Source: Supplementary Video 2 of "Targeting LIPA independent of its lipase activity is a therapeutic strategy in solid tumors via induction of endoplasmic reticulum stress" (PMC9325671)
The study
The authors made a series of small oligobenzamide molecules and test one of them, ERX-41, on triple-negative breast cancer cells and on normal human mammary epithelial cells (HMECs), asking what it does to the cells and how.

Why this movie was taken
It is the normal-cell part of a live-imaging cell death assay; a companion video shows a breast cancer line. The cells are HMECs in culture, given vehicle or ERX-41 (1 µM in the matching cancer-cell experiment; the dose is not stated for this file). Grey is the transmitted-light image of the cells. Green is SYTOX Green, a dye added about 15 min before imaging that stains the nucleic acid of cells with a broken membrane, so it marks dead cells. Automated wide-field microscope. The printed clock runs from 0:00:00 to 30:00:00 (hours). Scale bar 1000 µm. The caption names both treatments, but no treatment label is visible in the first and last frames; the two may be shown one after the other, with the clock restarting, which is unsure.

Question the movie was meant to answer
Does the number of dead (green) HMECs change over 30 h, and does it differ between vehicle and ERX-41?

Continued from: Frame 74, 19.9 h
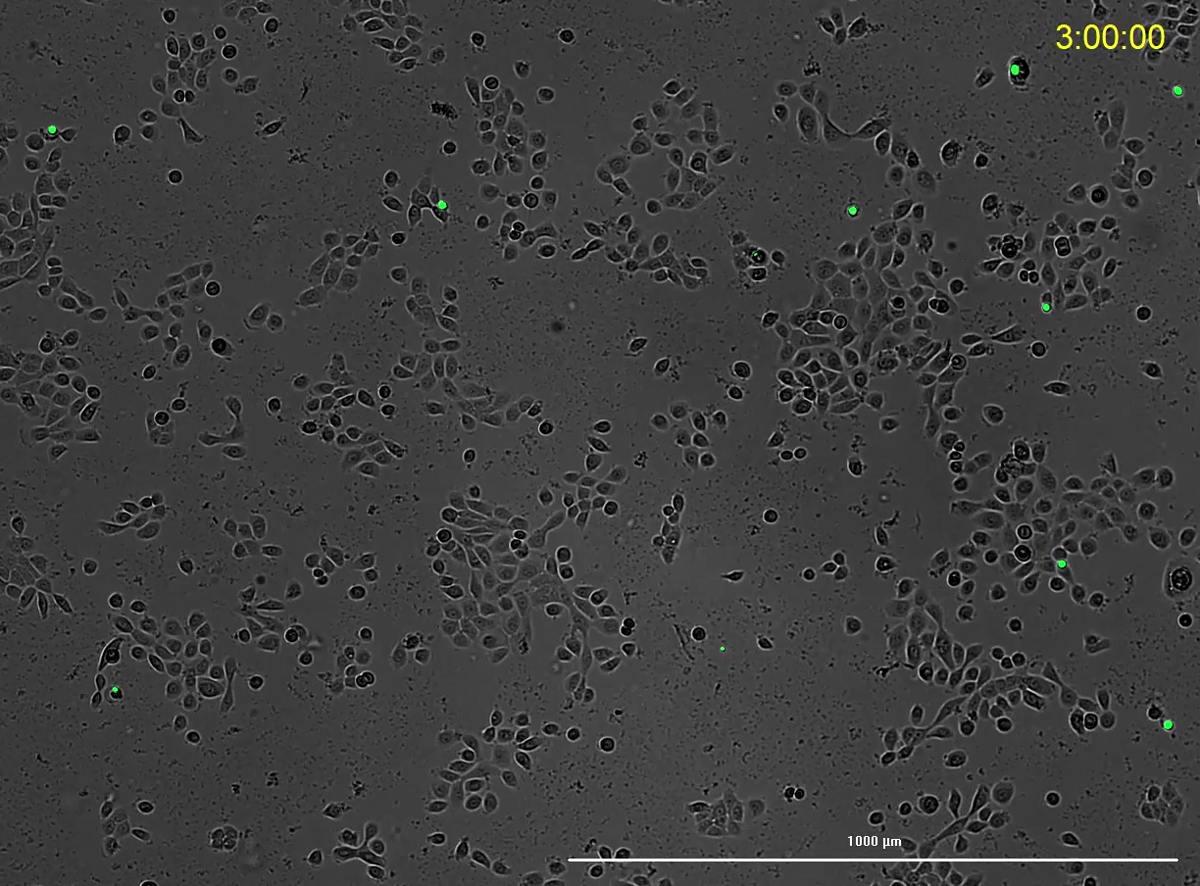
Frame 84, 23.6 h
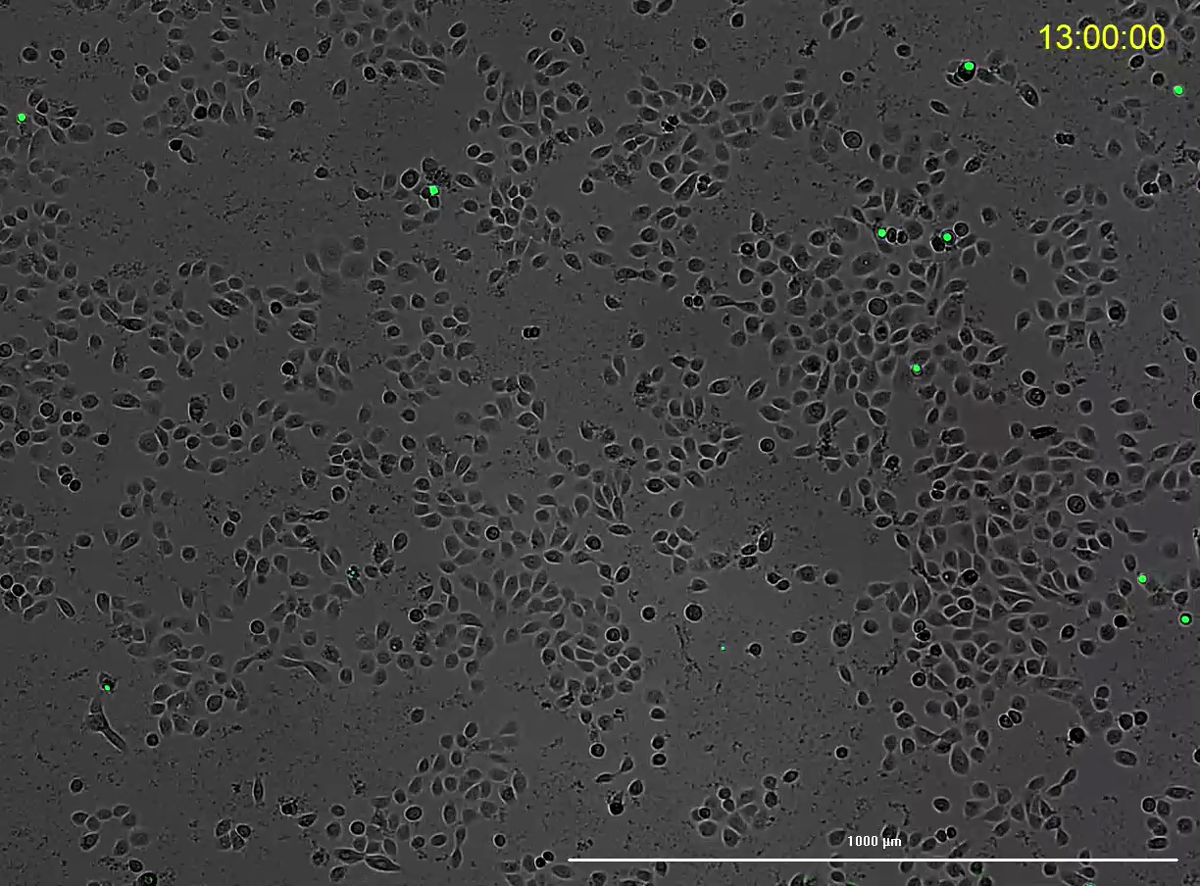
In the ERX-41 run the HMECs keep building an epithelium: over ten clock hours they crawl outward and multiply, so small islands broaden and link into a loose network. The two large groups nearly meet across the gap between them. The field now holds visibly more cells, still compact and polygonal rather than stretched thin, and several small round cells sit in tight pairs, as recently divided daughters would. Proliferation therefore probably continues, with some cells perhaps migrating in. Bare patches remain, as the sparse start would predict.

SYTOX-positive nuclei go only from nine to ten, hiding some turnover. One round, dye-free cell loses its membrane in place between 8 and 9 h, the clearest death so far. One corpse near the field edge is gone by 4 h and another by 6 h; the nucleus that appears on a cell of the upper large group by 7 h, some 250 µm away, could be that second corpse resettled. A further nucleus appears beside a clump of round cells in the sheet by 12 h. One round cell holds a much fainter signal from about 5 to 11 h without brightening, so its meaning is unclear. With more living cells, the dead fraction has probably fallen toward 1%. By 13 h, ERX-41 shows no clear wave of HMEC lysis, but delayed death remains possible.

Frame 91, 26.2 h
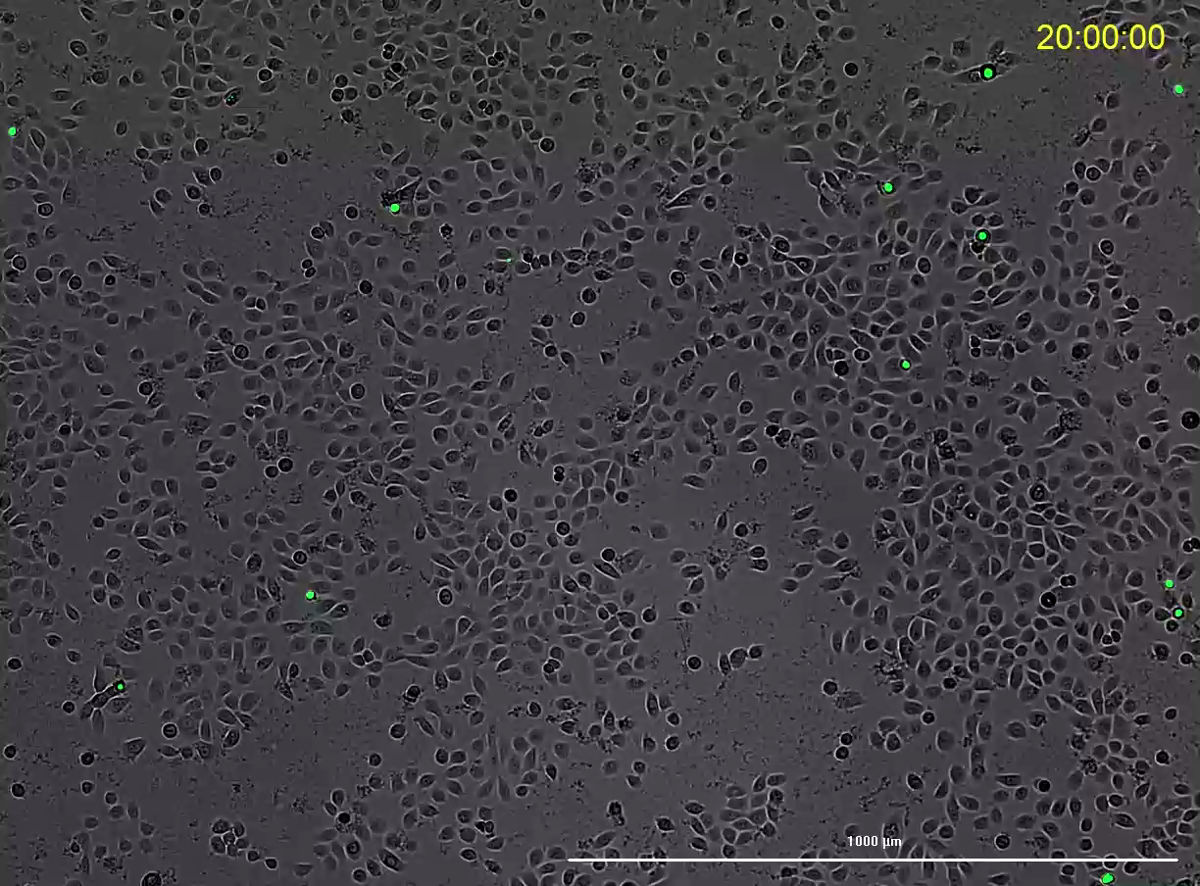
In the ERX-41 run the HMECs keep closing their epithelium: over seven clock hours the two large groups crawl into the gap between them and join into one cobblestone sheet, mostly between 15 and 19 h. Elsewhere islands thicken and link, yet their cells stay compact, so division probably still adds cells alongside migration. A broad bare area remains in the middle of the field, as the sparse start would predict.

SYTOX-positive nuclei rise only from ten to 12. One cell in a loose island shows faint, speckled dye at 13 h and a compact bright nucleus by 16 h, so its membrane probably failed gradually. The other addition appears at the field edge by 14 h and may have drifted in. Most older corpses persist and shift with their neighbours. The large cell bearing a SYTOX-positive nucleus since 1 h stretches into a spindle by 16 h, and by 20 h the stained nucleus lies in a dark, round body against an elongated cell whose own nucleus looks unstained. That favours a living cell carrying or engulfing a corpse. Dark granular clumps in the sheet exclude dye; they are probably gathered debris, though stressed cells are possible. With more living cells, about 1% or less are dead, still no delayed wave of lysis by 20 h.

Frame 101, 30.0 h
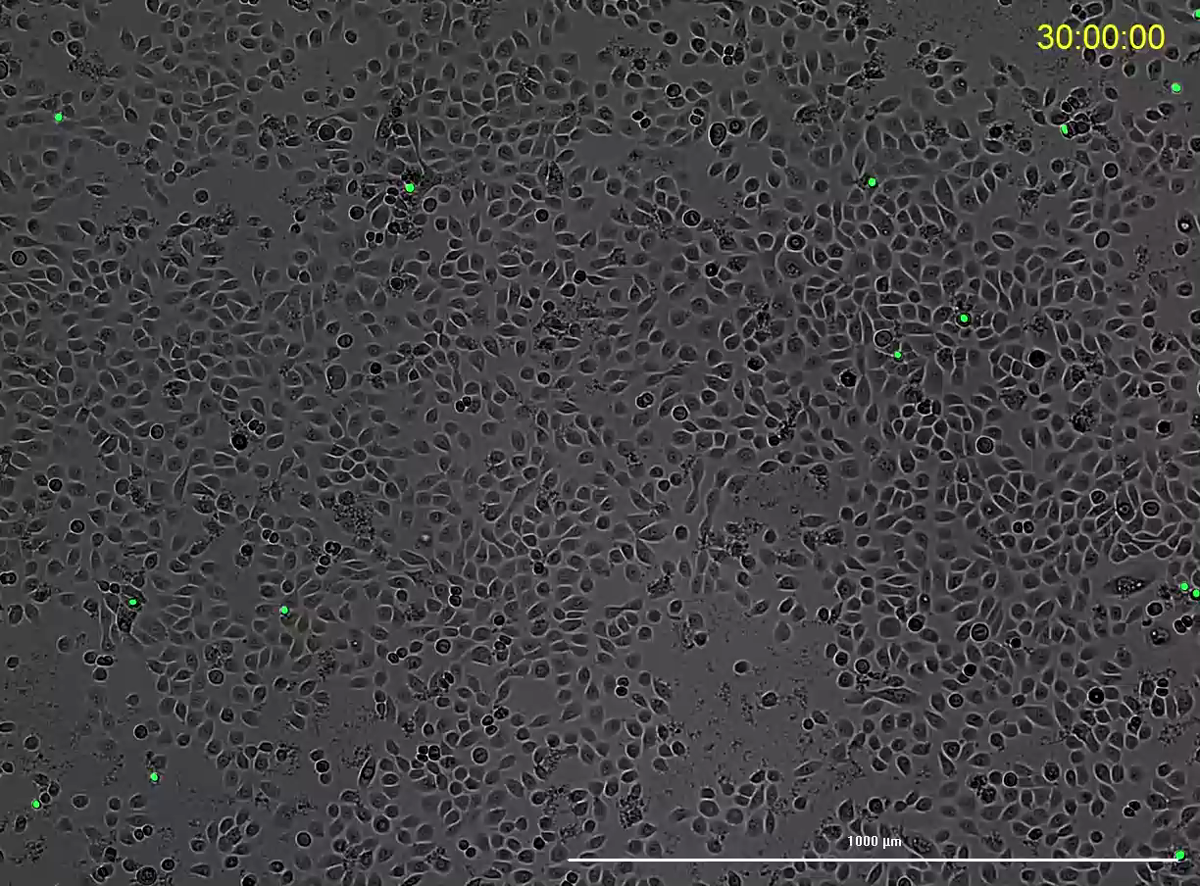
In the ERX-41 run the HMECs keep growing and migrating to the end: over ten clock hours they fill most of the central gap, link the islands into a broad cobblestone and leave bare substrate mainly lower in the field. Many more cells are packed in and stay compact, with tight round pairs among them, so proliferation probably continues. One corpse shifts about 140 µm, consistent with being carried by moving cells.

SYTOX-positive nuclei rise from 12 to 15. One appears in a sparse area by 21 h and persists; two others come into view at the field edges by 22 and 28 h and may have drifted in. With well over a thousand living cells, about 1% or less are dead.

The count rose from 5 to 15 here, against 13 to 18 in the vehicle run, so a small excess cannot be excluded. Living cells also multiplied roughly threefold, however, so the dead fraction is about what it was at the start. There is no wave of lysis, and incomplete closure fits the sparser start. HMECs therefore appear largely spared for 30 h, although SYTOX would miss non-lytic stress, and why they tolerate the drug is not shown.

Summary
Human mammary epithelial cells attach, crawl, divide and join neighbours into a cobblestone sheet, and an intact plasma membrane keeps SYTOX Green out. The movie shows two captioned runs in sequence, vehicle then ERX-41, each with its own 30 h clock.

With vehicle, HMECs started as subconfluent islands with 13 SYTOX-positive nuclei. They spread, merged their islands by about 11 h, nearly closed the sheet by 21 h and kept packing it to 30 h. More cells filled the field while staying compact, so they probably divided as well as migrated. Dead nuclei reached about 18.

The ERX-41 run started sparser with five dead nuclei. These cells also spread, formed a loose network by 13 h, joined two large groups between 15 and 19 h, and covered most of the field by 30 h, leaving some bare substrate. Dead nuclei numbered nine at 3 h, ten at 13 h, 12 at 20 h and 15 at 30 h. At least two cells lost their membranes in view, but no wave of death followed.

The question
Largely answered for these two fields. SYTOX-positive HMECs increase slightly in both runs, from 13 to 18 with vehicle (0, 21 and 30 h frames) and from 5 to 15 with ERX-41 (0, 13 and 30 h frames). Living cells multiply too, roughly 2.5-fold and threefold by approximate counts, so the dead fraction falls to about 0.5% with vehicle and stays near 0.8% with ERX-41. ERX-41 causes no mass membrane rupture and does not stop sheet growth.

The companion cancer-cell videos show that the assay can detect such a wave. With ERX-41, SYTOX-positive MDA-MB-231 cells stay near 70–80 for 9 h, reach about 100 by 11 h and exceed 850 by 30 h, while vehicle stays near 50–80. SUM-159 wild-type cells die even earlier, whereas the cells captioned KO resemble their own vehicle control. HMECs show nothing similar.

A small excess of HMEC death remains possible: corpses drift and detach, seeding differs and there is one field each. The HMEC dose is also unstated.

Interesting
Dark, granular, dye-free clumps lie in both sheets at 30 h but are more conspicuous with ERX-41, where bare substrate remains. Moving cells may sweep up or engulf debris, which looked abundant from the start; stressed cells or compound precipitate are alternatives. Confidence is moderate that clumps increase, low on cause or any drug link. Higher magnification, fluorescent beads, a cell-free drug well and ER-stress markers would separate these.

Round, dye-free cells, often in tight pairs, are present with both treatments at 30 h. They suggest continuing division, so proliferation itself may not make HMECs vulnerable; slowed mitosis or poor spreading could look similar. Confidence is moderate. H2B live imaging, phospho-histone H3 and EdU, with matched seeding, would test this.

Living HMECs may carry corpses. In the ERX-41 run a SYTOX-positive nucleus stays with one large cell from 1 h, through rounding and stretching into a spindle, and at 20 h an unstained nucleus seems to lie beside it. Epithelial cells are known to engulf dead cells [PMC5712531], but attachment alone could look the same. Two vehicle-run corpses also travel about 550 and 650 µm along one route, by local cell flow or by sliding. Confidence is moderate for carriage, low for engulfment. Labelled living nuclei, velocity mapping and an engulfment marker would test it.

